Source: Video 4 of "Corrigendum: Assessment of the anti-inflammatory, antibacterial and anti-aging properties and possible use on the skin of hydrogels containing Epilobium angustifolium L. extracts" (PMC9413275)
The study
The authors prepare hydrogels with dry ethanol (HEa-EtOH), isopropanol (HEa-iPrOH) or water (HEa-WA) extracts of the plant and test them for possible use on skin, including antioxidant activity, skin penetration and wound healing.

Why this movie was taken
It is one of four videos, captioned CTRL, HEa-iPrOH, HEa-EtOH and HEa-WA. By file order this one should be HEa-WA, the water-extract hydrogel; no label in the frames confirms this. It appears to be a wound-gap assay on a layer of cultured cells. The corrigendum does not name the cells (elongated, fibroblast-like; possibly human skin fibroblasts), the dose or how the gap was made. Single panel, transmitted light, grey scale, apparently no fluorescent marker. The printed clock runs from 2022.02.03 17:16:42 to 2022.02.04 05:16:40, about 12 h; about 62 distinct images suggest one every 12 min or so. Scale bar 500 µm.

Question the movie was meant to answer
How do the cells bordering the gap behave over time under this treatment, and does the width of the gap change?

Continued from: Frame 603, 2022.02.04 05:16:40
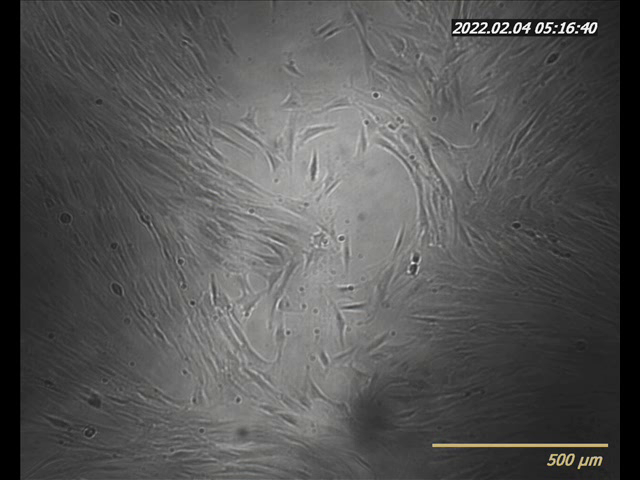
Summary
Fibroblast-like cells in a confluent sheet share an axis and restrict one another; a bare gap lets border cells polarise, protrude, grip, and pull their rears in. At 17:16 two sheets faced each other across about 500 µm, their borders lined with rounded cells. Most had respread by 18:46, with little advance. By 21:16 one leader had shed its tail and left its sheet, travelling alone and repeatedly reshaping as a stream followed it; later it doubled back along the gap. By 23:16 the gap was about 200 µm wide in its lower part but over 300 µm beside a bundle lying parallel to the edge. From 00:46 more cells left individually, some moving along the gap and one turning to cross it. From about 01:46 the bundle's innermost cell slid along the border instead of crossing. By 04:16 loose chains bridged the upper gap, and at 05:16 scattered spindles and triangular cells formed a patchy network. Behind the fronts, a few cells rounded, paired and respread, most likely by mitosis. Actin, adhesions and tension were inferred, not imaged.

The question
The movie answers this partly. It clearly shows border cells respreading (17:16 to 18:46), then migrating as streams and individuals (21:16 onward). Open area stays within about 2% of its start until 18:46, then falls to roughly 60-80% by 23:16, depending on how the edge is drawn. The gap is loosely bridged in places by 04:16 but does not close: at 05:16 over 200 µm stays open beside the edge-parallel bundle. Migration accounts for most visible narrowing; division adds little at the front.

The three sister movies also narrow, and by about six hours all keep less open area than this one: roughly 45-70% in the first, by file order the control, and less in the other two. So this field gives no sign of faster closure. But each condition is one field, filmed on a different date and labelled only by file order, with different starting widths and cell alignment, so no treatment effect can be claimed.

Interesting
First, the edge-parallel bundle never turns, while neighbours pointing inward advance. Its innermost cell instead slides about 80 µm along the border between 01:46 and 05:16. An edge-parallel border also lags behind inward-pointing cells in the first sister movie, so this need not come from the treatment. Fibroblasts around gaps in collagen gels likewise migrate along the edge (PMC4799373). I am confident of the behaviour, but less of the cause. Gaps cut along or across aligned sheets would test orientation; laser cuts across the bundle, watching for recoil, would test tension.

Second, cells that leave the stream lose its shared axis and become triangular or short. One doubled back along the gap, another turned and crossed. Contact with neighbours may sustain direction, but lowering N-cadherin sped scratch migration in 3T3 fibroblasts (PMC3352877), so the link is uncertain. Tracking isolated and streaming cells, with N-cadherin blocked in some cultures, would test it.

Third, most rounded border cells respread within 90 minutes while open area hardly changes. Respreading seems to delay closure, not mimic it, so closure rates counted from time zero would include this lag. I am fairly confident that respreading occurs, though some material may have detached. Comparing scratched with barrier-made gaps, using a viability dye and treated and control wells, would show whether treatment alters recovery.

